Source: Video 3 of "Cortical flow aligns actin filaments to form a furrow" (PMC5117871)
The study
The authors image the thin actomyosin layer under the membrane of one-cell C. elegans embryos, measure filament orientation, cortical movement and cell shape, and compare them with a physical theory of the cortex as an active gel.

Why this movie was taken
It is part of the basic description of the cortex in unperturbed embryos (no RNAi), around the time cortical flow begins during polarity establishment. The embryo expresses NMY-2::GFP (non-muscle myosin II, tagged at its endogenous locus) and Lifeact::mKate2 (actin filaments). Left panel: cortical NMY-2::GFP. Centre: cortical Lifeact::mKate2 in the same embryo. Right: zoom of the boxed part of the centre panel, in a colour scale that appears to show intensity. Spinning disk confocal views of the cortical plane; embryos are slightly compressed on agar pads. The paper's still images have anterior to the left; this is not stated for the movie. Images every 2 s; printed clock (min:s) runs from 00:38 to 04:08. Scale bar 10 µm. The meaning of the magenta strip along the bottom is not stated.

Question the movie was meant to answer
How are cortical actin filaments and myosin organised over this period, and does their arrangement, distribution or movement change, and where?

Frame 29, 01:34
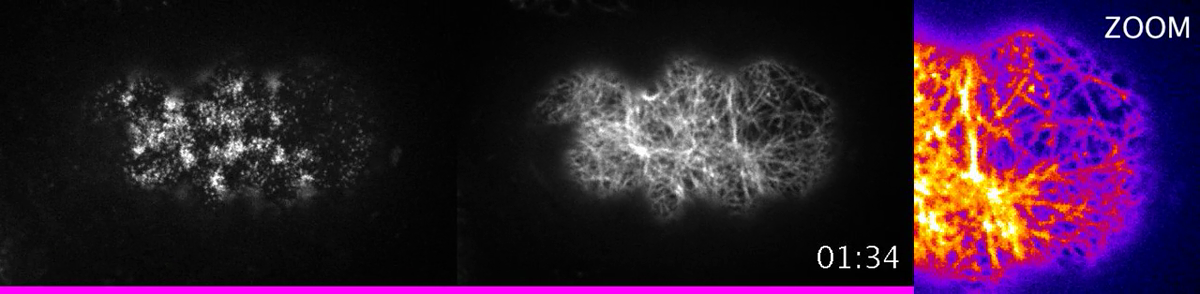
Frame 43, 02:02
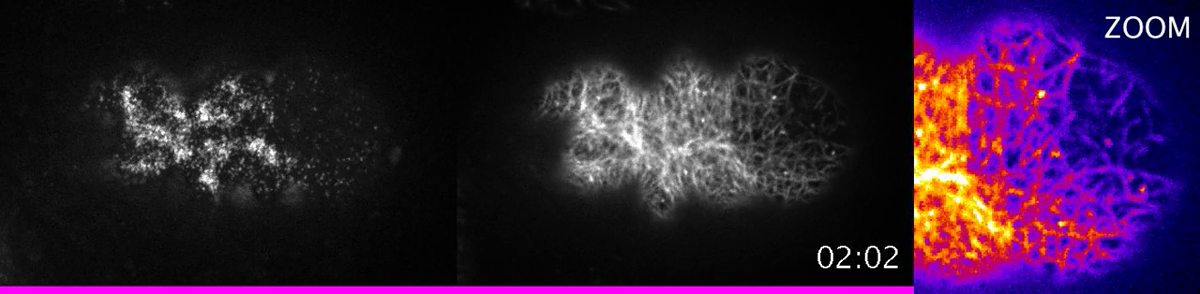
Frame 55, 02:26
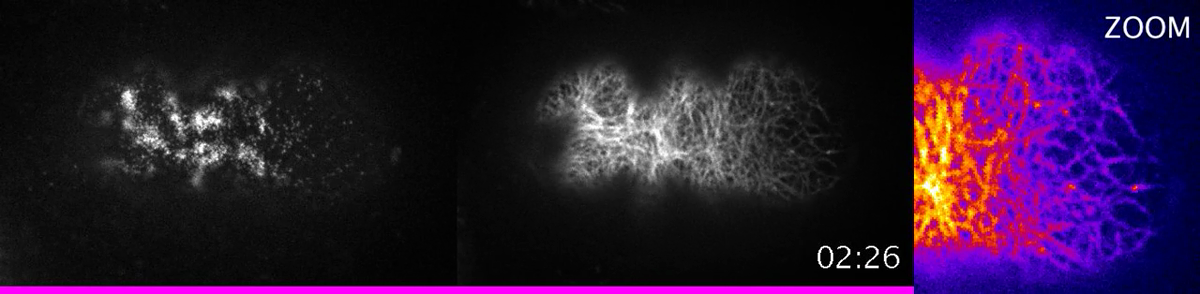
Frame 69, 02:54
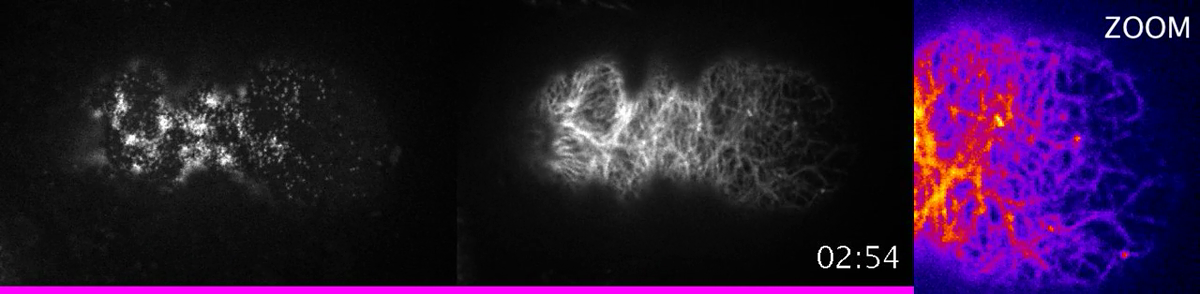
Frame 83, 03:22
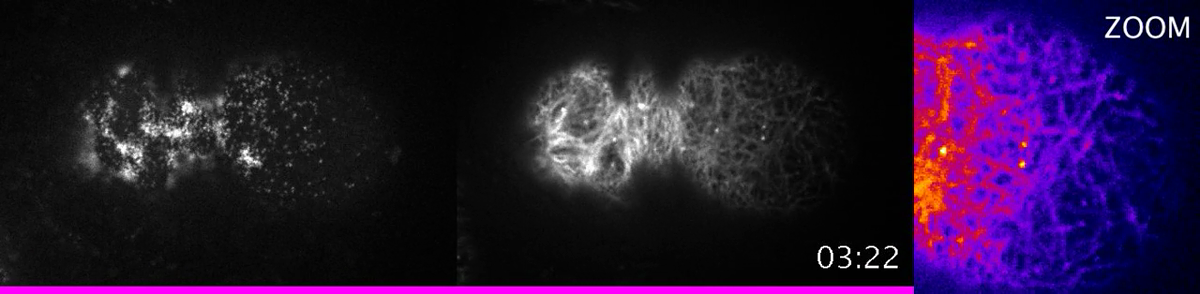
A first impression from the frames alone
The sideways sweep is faster near the posterior tip than nearer the border. Seen: two long-lived actin puncta stay roughly 4 to 6 µm apart along the axis, but between about 02:20 and 02:56 the tipward one travels clearly further around the girth, roughly 1.5 times as far by eye. Known: a rigid rotation about the long axis would make surface speed equal or slower where the radius shrinks toward the pole, and foreshortening would slow it further. Inference: the posterior surface shears internally, fastest where NMY-2 clusters are fewest. The sweep is therefore neither embryo rolling nor a rigid cap, and low friction or low viscosity in the thinned cortex may let torque made elsewhere drive fast slip.

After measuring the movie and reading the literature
Sideways cortex sweep is faster towards the tip
While the back end of this worm egg polarises, its surface layer briefly slides sideways about 1.6 times faster near the tip than about 4.5 µm closer to the middle, probably because the flow starts off-centre on one flank and then swings into line with the egg.

The cause is not directly tested: no centrosome is visible in Video 3, and no friction, viscosity or torque was measured. The motion itself is solid. In frames 49-70 the tipward actin punctum moves 5.9 µm around the girth and the inner one 3.7 µm, ratio 1.62. The mesh does the same on the middle and lower cortex, from about 2 µm/min at the dense border to 8-9 near the tip, and NMY-2 specks agree. With independent windows the gradient is clear in frames 42-63, unclear in 63-70 and reversed afterwards. The upper flank does not join the sweep. A posterior edge speck is still, and rolling would make the tip slower. So the posterior cortex shears internally, as the first reader said, for about a minute.

Its explanation by torque and slip is weaker. The upper posterior flank clears first, with lower/upper actin peaking at 1.84 and returning to 1.0, and the cortex moves away from that side before turning anterior. The sweep runs away from the first-cleared flank in 3 of 3 embryos that show one clearly, Videos 1, 3 and 4, although only Video 4 has the opposite side. There the vorticity is also reversed, -1.55 against about +0.65 /min in Videos 1 and 3, and in all three it disappears while anterior flow continues. A fixed-handed torque predicts neither. The RNAi embryos, one each, show little or no such shear.

Several measurements limit this. Video 3 fans out, but Videos 1 and 4 do not, so radial outflow is not general; Video 4's first minute of sideways flow is not tip-weighted. A quarter or more of the variance stays unexplained. Videos 1 and 3 keep about 2 µm/min of downward motion, close to the ~2.5 of published chiral flow and of the same sense if the images are unmirrored, which I assume.

The source paper plots a mean transverse speed of about -1 µm/min, neglects it, and discarded embryos polarising from the side. Its still series shows the uneven clearing without remark. Chiral shear and reorientation after lateral initiation are known. What is left is a small quantitative addition: a brief, tip-weighted shear whose sign follows the cleared flank in three embryos. Many embryos with centrosomes imaged, cleared from either flank, would be needed to establish it.

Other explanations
A. Rolling or rigid cap: rejected, <0.03. A roll leaves 1.03-1.57 of vy variance unexplained in frames 34-70; apparent angular rate rises 0.26 -> 0.96 /min to the tip (assumed spheroid). ani-1 at 160 s shows a bulk shift: -5.4 to -3.3 µm/min, slowest at the tip.
B. Fixed-handed chiral torque as MAIN driver (first reader): about 0.12. For: published sense and nonzero vorticity in Videos 1 and 3; 2 of 3 embryos share the sign; a residue of about 2 µm/min persists. Against: sign reverses in Video 4, and shear vanishes while anterior flow is fast. Limit: Video 4 is one strongly side-initiated embryo, and torque could still bias Videos 1 and 3.
C. Low friction or viscosity letting the tip slip: about 0.08 as a main cause, not testable here; it could also coexist with the off-axis source.
D. Tracking, drift or display artefact: <0.02.

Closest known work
Nearest for the shear: PMC4269833 (Naganathan 2014; passages opened). Counter-rotating zygote flow, ~-2.5 µm/min posterior and ~+1 anterior, counterclockwise from the posterior pole, with a fitted vy(x). Same: internal transverse shear. Differs: averaged over time and embryos, slower, fixed handedness; I could not view its plotted tip values.
Nearest for the cause: PMC13630317 (opened). Lateral symmetry breaking, then the posterior domain moves to the nearest pole (axis convergence; it cites Bhatnagar et al., which my search did not find). Differs: no tip-versus-border speeds in the passages read.
PMC5117871 (source, opened): Video 4, Fig 1-figsupp1d, Fig 2-figsupp1d.
PMC6803361 (abstract only): rotational flow in compressed embryos during cytokinesis.
Left as new: only the measured brief, tip-weighted shear and its sign reversal with the cleared side, in 3 embryos.

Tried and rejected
Rigid roll and rigid in-plane rotation: poor fits. Stage drift: static edge speck. Punctum swap: continuous to about frame 70, later points not used. My own first reading, a fan-out as the general pattern, was dropped: divergence is not positive during the burst in Videos 1 and 4. Full curvature correction could not be done (no z-stack or medial plane in Video 3; the spheroid of length 50 µm and radius 15 µm is assumed). Cortical upper/lower brightness in other movies depends on baseline, so only its change was used. In ani-1 a small downward rise to the tip (-0.5 to 1.8 µm/min at 240 s, up to 2.8 at 440 s) was not counted as a clear repeat.

